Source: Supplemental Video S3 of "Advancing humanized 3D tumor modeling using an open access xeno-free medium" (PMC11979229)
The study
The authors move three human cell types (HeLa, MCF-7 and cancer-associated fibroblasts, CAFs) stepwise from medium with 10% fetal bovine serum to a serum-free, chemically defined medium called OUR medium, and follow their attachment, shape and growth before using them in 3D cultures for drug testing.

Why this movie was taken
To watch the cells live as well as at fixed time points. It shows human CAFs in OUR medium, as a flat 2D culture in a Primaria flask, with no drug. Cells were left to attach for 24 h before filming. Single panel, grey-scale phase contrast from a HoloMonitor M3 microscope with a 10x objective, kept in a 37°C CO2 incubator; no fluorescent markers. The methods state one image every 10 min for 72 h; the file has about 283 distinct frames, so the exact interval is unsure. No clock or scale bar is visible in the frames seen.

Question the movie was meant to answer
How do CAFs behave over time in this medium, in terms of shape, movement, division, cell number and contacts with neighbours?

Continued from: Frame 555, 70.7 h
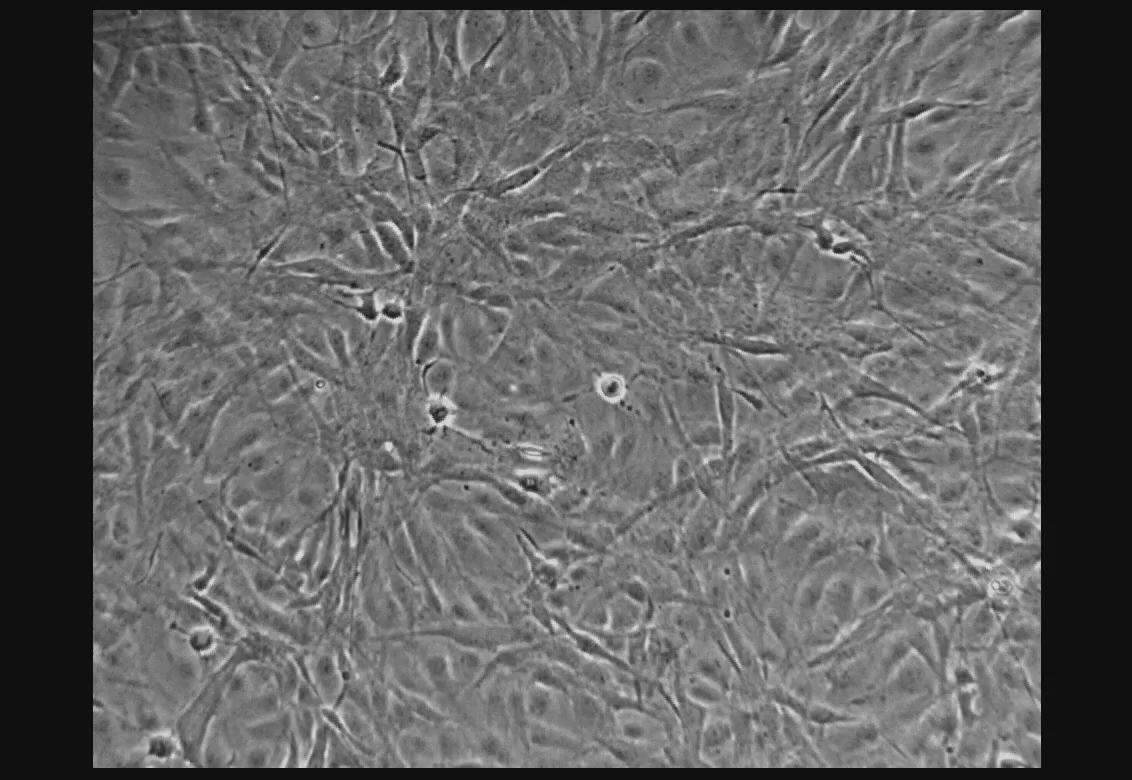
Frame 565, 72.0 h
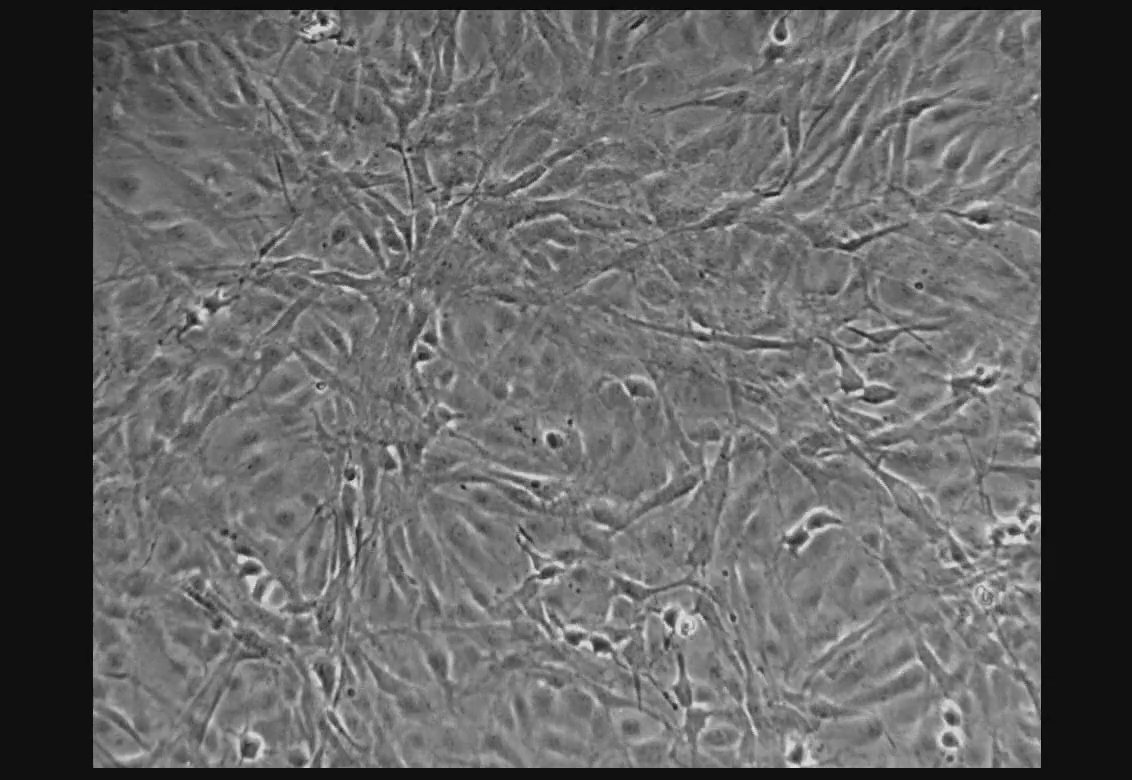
The CAFs complete several divisions within about an hour, so after 72 h they still round, split and re-adhere quickly in a closed sheet. In the centre, the sphere at 70.7 h is two touching bodies by 71.0 h; these turn angular by 71.4 h and are largely flat by 72.0 h, as expected when cytokinesis is followed by renewed adhesion. Other single round cells become pairs between 71.1 and 71.4 h, 71.4 and 71.6 h, and 71.7 and 72.0 h at scattered sites, which argues against one local niche driving proliferation.

Among the debris of the fragmented cell, a small, bright, lens-shaped body shortens and rounds up between about 70.9 and 71.3 h. It is small, dark and round by 71.4 h and neither splits nor spreads by 72.0 h. It could be a remnant of the dead cell, a second dying cell or one just rounding.

Spindles still radiate from the upper convergence, even as nearby cells round and flatten, so division probably proceeds without dismantling this tension focus. The granular sphere on the sparser side remains unspread.

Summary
CAFs adhere, pull on neighbours and divide, turning scattered cells into a tensioned sheet. In the first field (0-1.3 h), attached spindles and broad cells ruffle, extend processes and migrate. The scene then changes abruptly, so development is followed from 1.5 h. Division is clear from the start of this field: cells round on thin tethers, become two touching bodies and respread within about an hour (1.5-2.4 h), and others follow at 5-7, 10 and 15 h. Yet open plastic changes little until about 20 h, because cells gather into an overlapping mesh by 10 h, cords and chains by 18 h, and a net around smooth-edged bare patches by 24 h. Actomyosin tension and cell-cell adhesion probably hold these borders. Open plastic then roughly halves between 20 and 29 h, helped by cells that divide in the borders and across gaps (19.7, 26.0-27.2, 28.7 h), despite local retractions; the last two large gaps close at about 56 h. The closed sheet keeps remodelling: bundles form and fade while spindles converge on a lasting focus from about 58 h. Division continues to 72 h. A few spheres never clearly spread, and one rounded cell fragments near 70 h.

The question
The movie answers this largely, but only partly for number. CAFs in OUR medium stay attached, polarised and motile, divide from 1.5 h to 72 h, make loose contacts that become cords and a net (10-31.7 h), and reach confluence at about 56 h. Division is best shown at 1.8-2.4 h, 10.0-10.6 h, 15.2-16.0 h and 70.7-72.0 h, when single rounded cells become pairs that flatten as separate cells. The loss of open plastic, with these repeated divisions, supports net growth. Cells were not counted, immigration and overlap contribute, the field changes near 1.5 h, and no serum control is shown, so neither growth rate nor equivalence to serum can be judged. The frame interval is also unsure: at one image per 10 min, all durations here would be about 30% longer.

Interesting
1. Bare patches keep smooth, concave borders for hours (24.3, 31.7 h), and a strand crossing one releases after about 30 h, while cells divide in line along the rims (19.7, 29.9, 38.2 h). This suggests cords under tension that also orient division, perhaps with uneven adhesion or matrix. Confidence is moderate. Laser-cut a border and measure recoil, inhibit myosin II with blebbistatin, and stain fibronectin.

2. CAFs still round and split in a closed sheet (56-72.0 h), so contact inhibition looks weak. I am confident that division continues, but less so about the cause: weak YAP restraint, strong growth factors or overlapping layers could explain it. Track lineages with a histone reporter, measure EdU and YAP against local density in both media, and image in depth.

3. Spindles radiate from one point for about 14 h (58-72.0 h) while other bundles dissolve. It may be an early contractile nodule or simply a topological defect in cell alignment; on ridged substrates, fibroblasts become denser at +1 defects without clear inward migration, which has been attributed to local division (PMC10372565). Confidence is low. Use traction force microscopy, confocal stacks and α-SMA staining, with and without myosin inhibition.

